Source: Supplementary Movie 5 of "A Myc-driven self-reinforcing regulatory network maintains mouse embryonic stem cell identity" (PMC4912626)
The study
The authors ask how the transcription factor Myc acts in mouse embryonic stem cells (ESCs). They use R1 ESCs carrying MycER, a Myc fusion protein switched on by the drug 4-hydroxytamoxifen (OHT), and compare cells grown with the growth factor LIF, with OHT instead of LIF, or with neither.

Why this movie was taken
It is one of a set for single-cell tracking under different culture conditions. By its caption, it shows "Myc-derived" ESCs at passage 9: cells first grown in OHT without LIF, then without both. The caption says H2B-mCherry (a chromatin label); the Methods say H2B-eGFP. Single greyscale panel; the channel is not stated. The Methods give a 20× objective, one image every 20 min, for 48 h at 37 °C; this file has 124 frames, so its exact duration is unsure. No clock or scale bar is visible.

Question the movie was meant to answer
How do individual cells and their descendants behave over time in this culture condition?

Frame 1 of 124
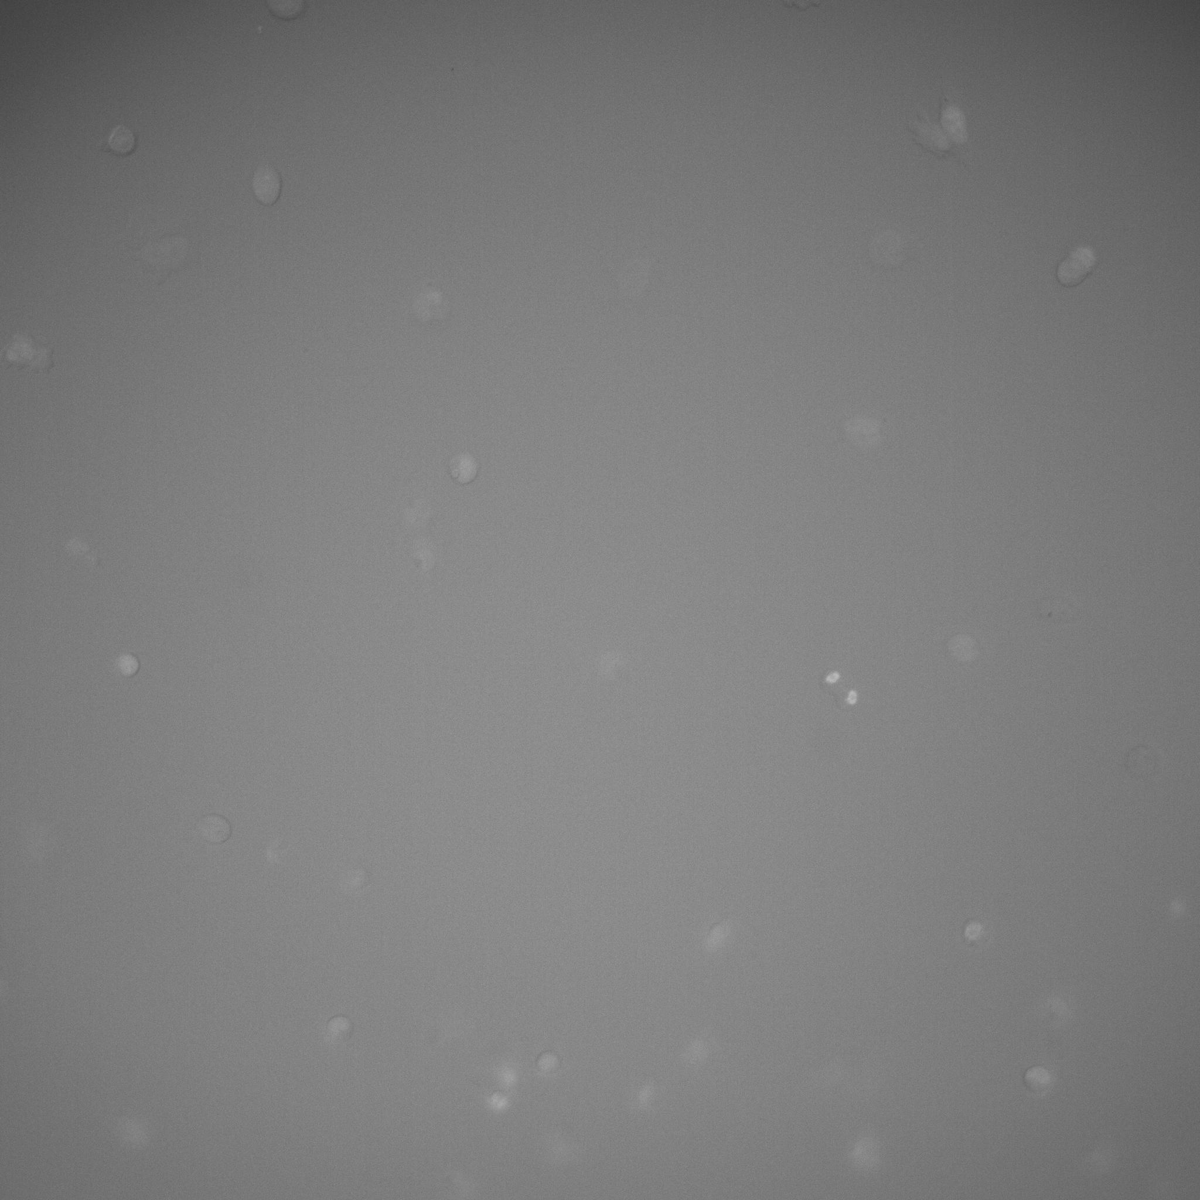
Mouse embryonic stem cells are scattered here as mostly single cells, so each can found a traceable family. In ordinary culture, LIF signals through STAT3 to sustain the pluripotency network, including Myc, and its withdrawal normally lets ESCs drift into differentiation. These cells instead passed through a period of OHT-activated MycER without LIF, then lost both supports. The test is whether their descendants keep dividing, surviving and building compact colonies, as self-renewing ESCs do, which would suggest that transient Myc activity left a self-sustaining state, probably through the cells' own Myc. Behaviour alone cannot prove pluripotency.

At the start, most cells are rounded and isolated, with little spreading, as expected soon after dissociation and plating; several look blurred, perhaps because they sit at different heights while attaching. A few are paired or touching, either recent sisters or cells that never separated. Some nuclei glow faintly, consistent with an H2B reporter, though the cell outlines suggest transmitted light contributes too. Two small, bright bodies lie side by side right of centre: if this is H2B, they are probably condensed sister chromatin sets late in mitosis, but shrunken dying nuclei remain possible. Decondensation into two growing nuclei would support division.

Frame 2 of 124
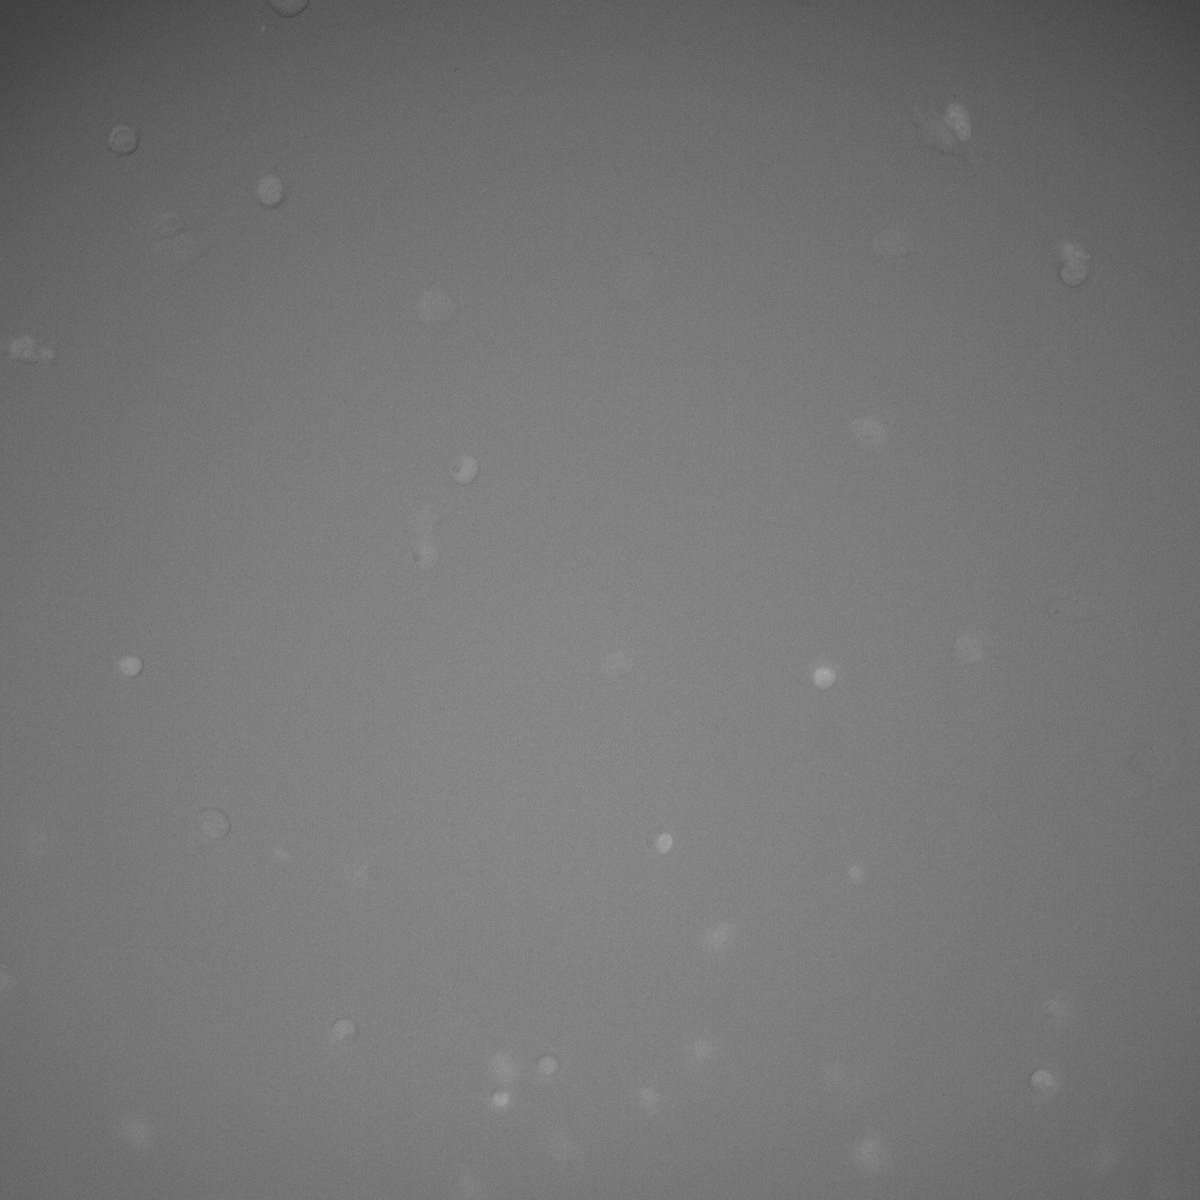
Most cells are holding their positions, so they have probably attached, while a small minority is still loose. The two compact bright bodies have given way to one larger, rounder body at almost the same place. Its total signal is no lower than the pair's, so both chromatin sets are probably still present and overlapping in view. That fits sisters that have just left mitosis, although two separate nuclei are not visible yet and a dying cell remains possible. A small bright cell toward the lower right has left its place, and a similar body now lies well to one side among neighbours that barely moved. A fainter body seems to have jumped a similar distance the same way, so these are probably unattached cells carried by the medium rather than a daughter crawling off.

Attached cells are changing shape without clearly dividing. An oval cell at upper left has rounded up, which could precede mitosis but could equally be weak adhesion. In the pair at upper right, one partner has become small and irregular, perhaps through blebbing, either early death or active cortical contraction. One interval of probably 20 minutes is too short to judge proliferation.

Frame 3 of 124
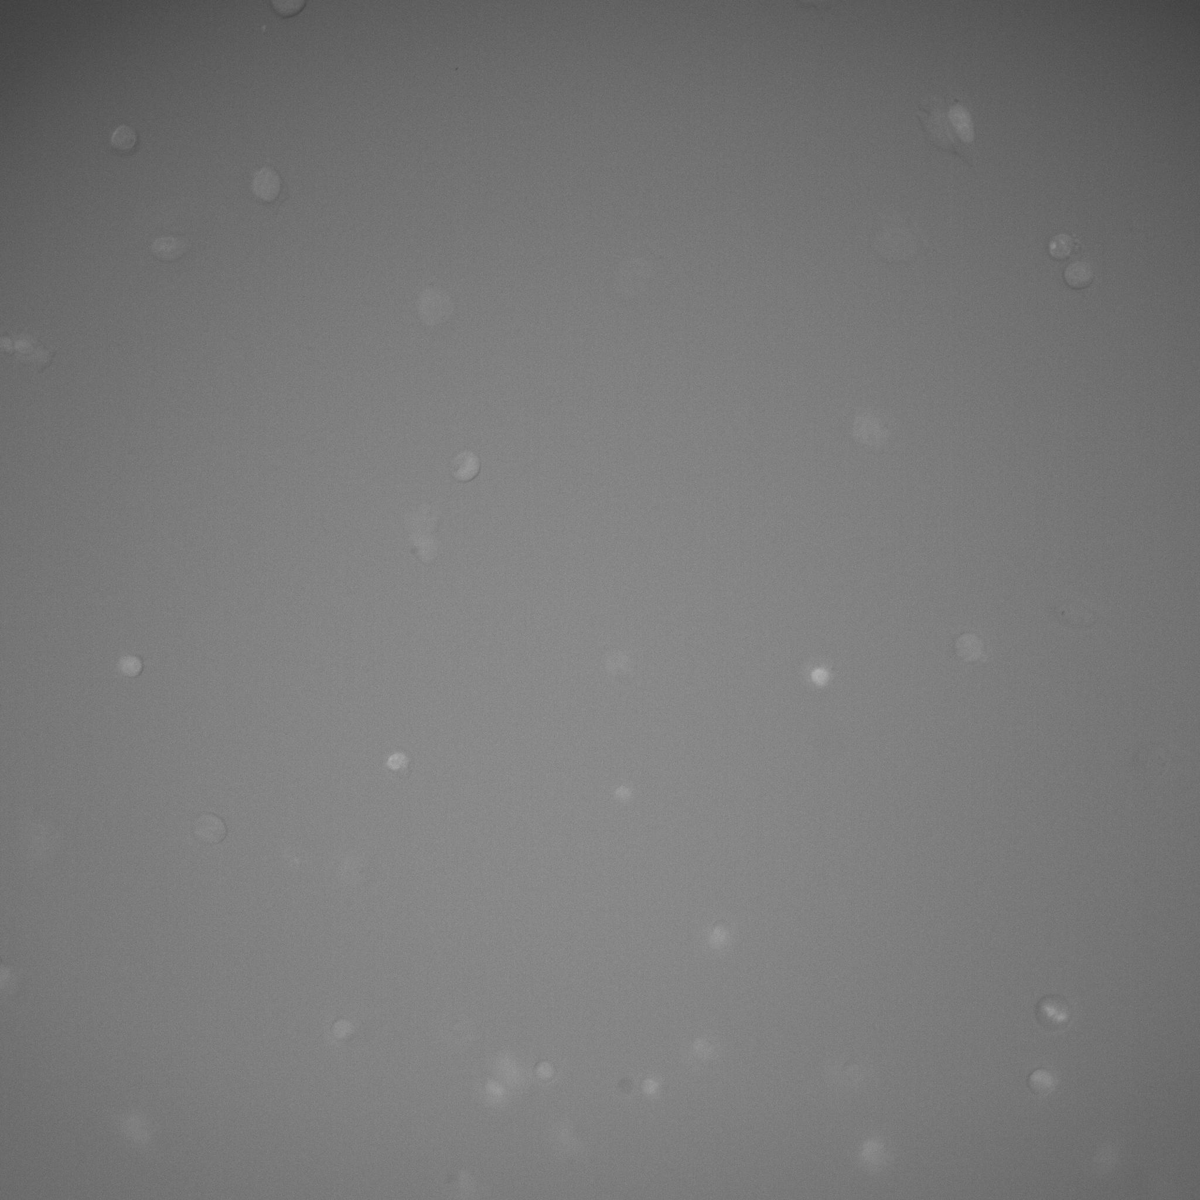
A cell near the lower right is now the best candidate for mitosis: it has rounded up, with two bright, closely spaced masses inside an intact outline, as expected if H2B-marked chromatin is separating in anaphase. It was only a blur before, so its entry into division was not seen, and fragmented chromatin in a dying cell would look similar. Two local daughters with expanding nuclei would settle it.

In the upper-right pair, the irregular partner has become round and stands apart from its neighbour, but its interior now holds small, bright chromatin clumps, and tiny vesicles lie beside it. Its neighbour stays evenly grey. Clumped chromatin with shed blebs favours early apoptosis over a simple cycle of cortical contraction and relaxation.

Two bodies in the middle have vanished and two similar ones appear displaced by nearly the same distance and direction, much as in the interval before, while nearby cells stayed put. If they are the same bodies, shared flow carried these unattached cells, rather than active crawling. Most other cells remain rounded and anchored, with little spreading.

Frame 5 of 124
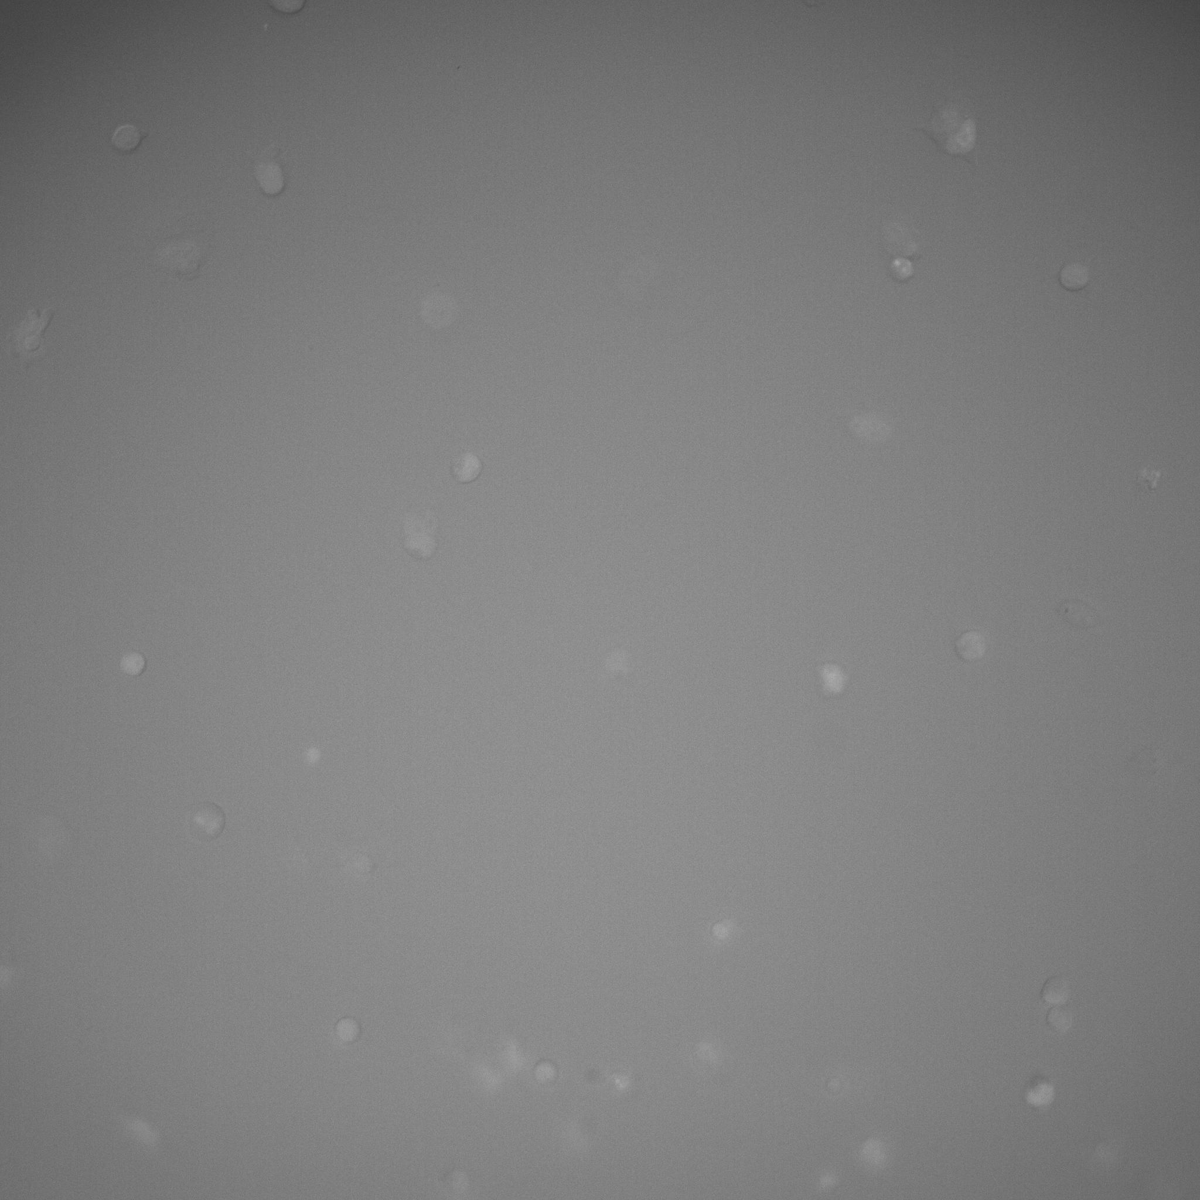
At least one founder can complete division in this condition. The rounded cell at lower right stayed single for one more interval, its bright chromatin still compact, then gave way to two smaller, rounded cells touching at the same spot. Local paired daughters make fragmenting death unlikely. Anaphase normally lasts only minutes, so my frame 3 anaphase call was probably early: the cell was more likely still aligning its chromosomes, and segregation and cytokinesis came between frames 4 and 5. Whether both daughters survive is still open. A second round cell, toward the left, now holds condensed chromatin and is probably in mitosis too.

Adhesion is also sorting the cells. The once-irregular partner in the upper-right pair left its stationary neighbour in one fast move, then slowed and came to rest against a spread cell. Such a jump suggests detachment and drift more than crawling, and the bright chromatin clumps it still carries suggest a dying cell that has let go. At upper left, an oval cell has flattened and broadened, and a nearby cell extends a thin protrusion, consistent with integrin adhesions now supporting actin-driven spreading.

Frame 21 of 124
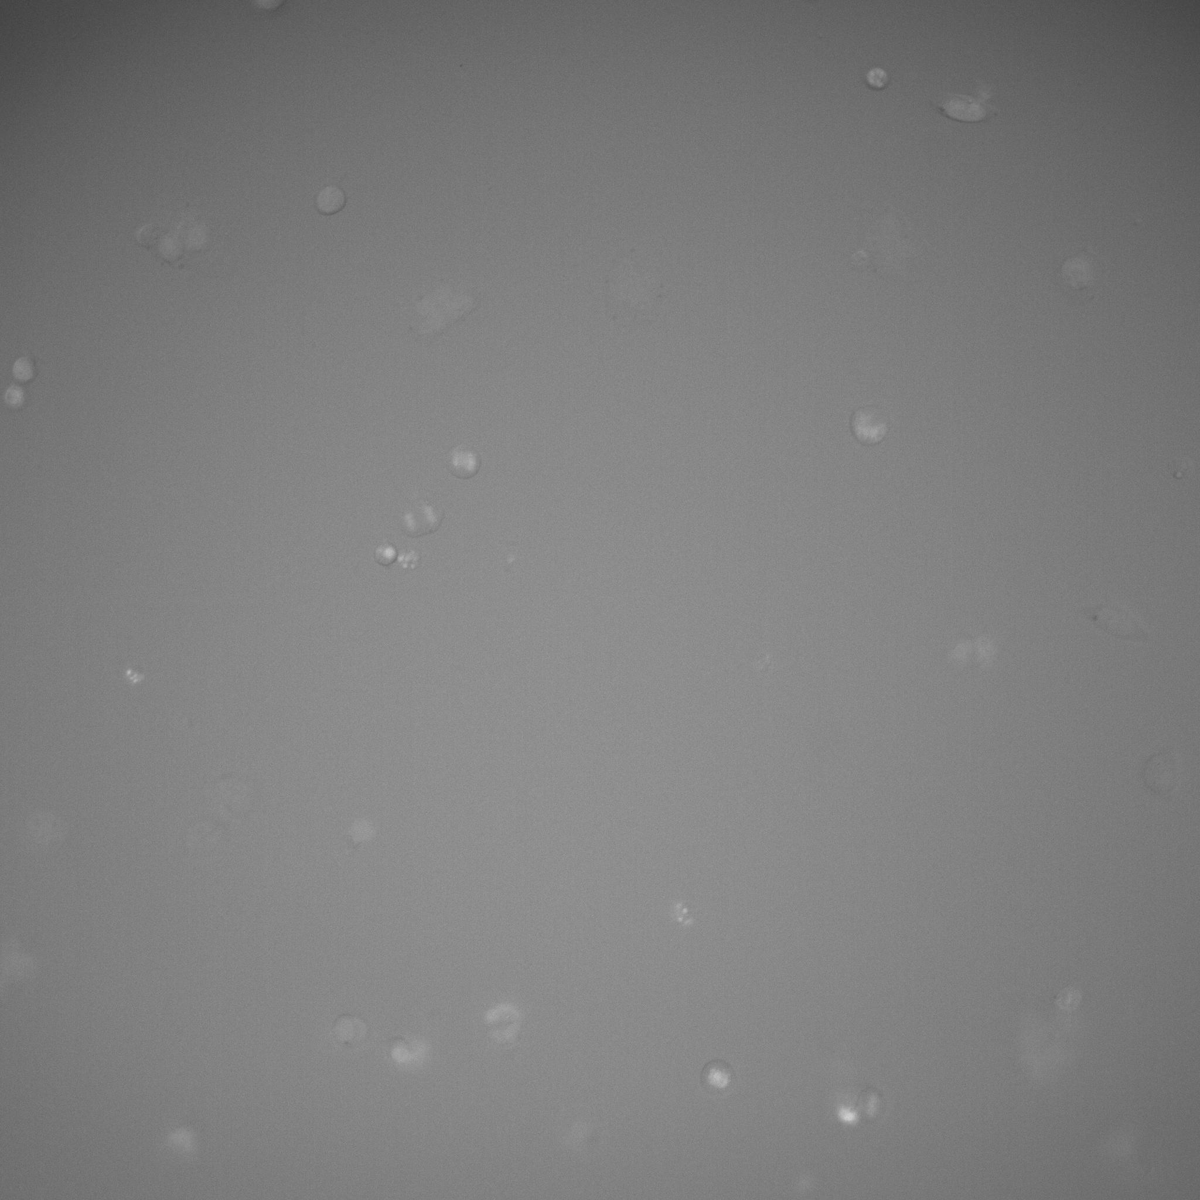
The population is now proliferating and dying at once. A cell left of centre is in anaphase, with two parallel H2B-like bars separating inside one outline. The left founder with condensed chromatin had split by frame 6, and the spread cell beside the dying drifter formed a plate at frames 6–7 and two daughters by 8. A cell at the left edge rounded up and then became a touching pair, and the flattened cell at mid-right has rounded around condensed chromatin, probably entering mitosis. At upper left, an oval cell divided by frame 11 into two cells that moved apart, one probably joining a loose cluster near the spread cell. Motility is therefore dispersing some sisters rather than building a compact colony.

Other cells fail where they sit. The round cell at far left and another below centre broke into clustered bright granules over hours, consistent with apoptotic chromatin fragmentation. Right of centre, the bright body resolved by frame 10 into two touching cells, which supports my first reading of newborn sisters, but both became granular and drifted off, and only faint debris remains. Division therefore does not guarantee survival, perhaps because weak adhesion limits survival signalling. The lower-right daughters flattened where they were born and stayed visible as a faint pair, until a neighbouring cluster made them hard to tell apart.

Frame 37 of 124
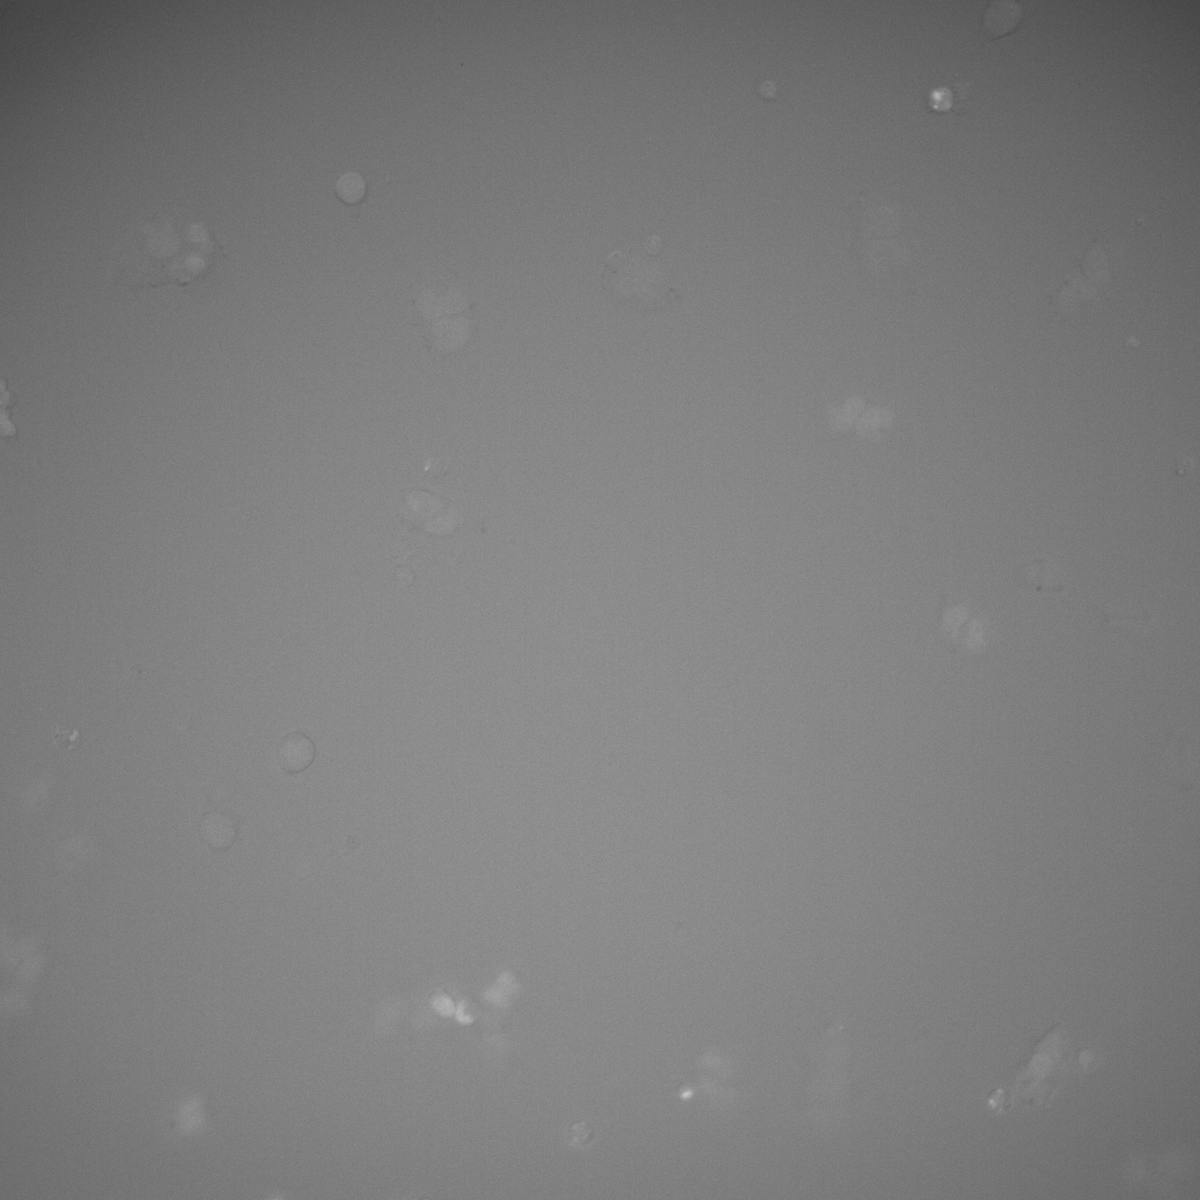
Surviving cells are now keeping their daughters together, building families of touching cells. The anaphase cell left of centre gave two adjoining cells whose nuclei are larger and dimmer, as expected when H2B-marked chromatin decondenses after mitosis. The rounded mid-right cell formed a clear metaphase plate at frame 22 and two touching daughters by 23, which founded the right-hand group. My emphasis on dispersal at frame 21 was therefore too general: cell-cell adhesion, probably through E-cadherin, is holding many sisters together. At lower left, one bright plate at frame 36 has become two bright, adjacent bodies, probably newly separated daughter chromatin, and a neighbour's plate had split one frame earlier.

Death continues alongside. The cell just above the anaphase pair already had condensed chromatin at frame 21; it broke into bright lobes at 22, then shrank to a compact point for hours and nearly vanished. It may have died during mitosis, although apoptosis with early chromatin condensation could look the same. Near the bottom, cells fragmented into granules. The long-lived spindle-shaped cell at upper right abruptly became round and bright; mitosis or apoptosis could explain this.

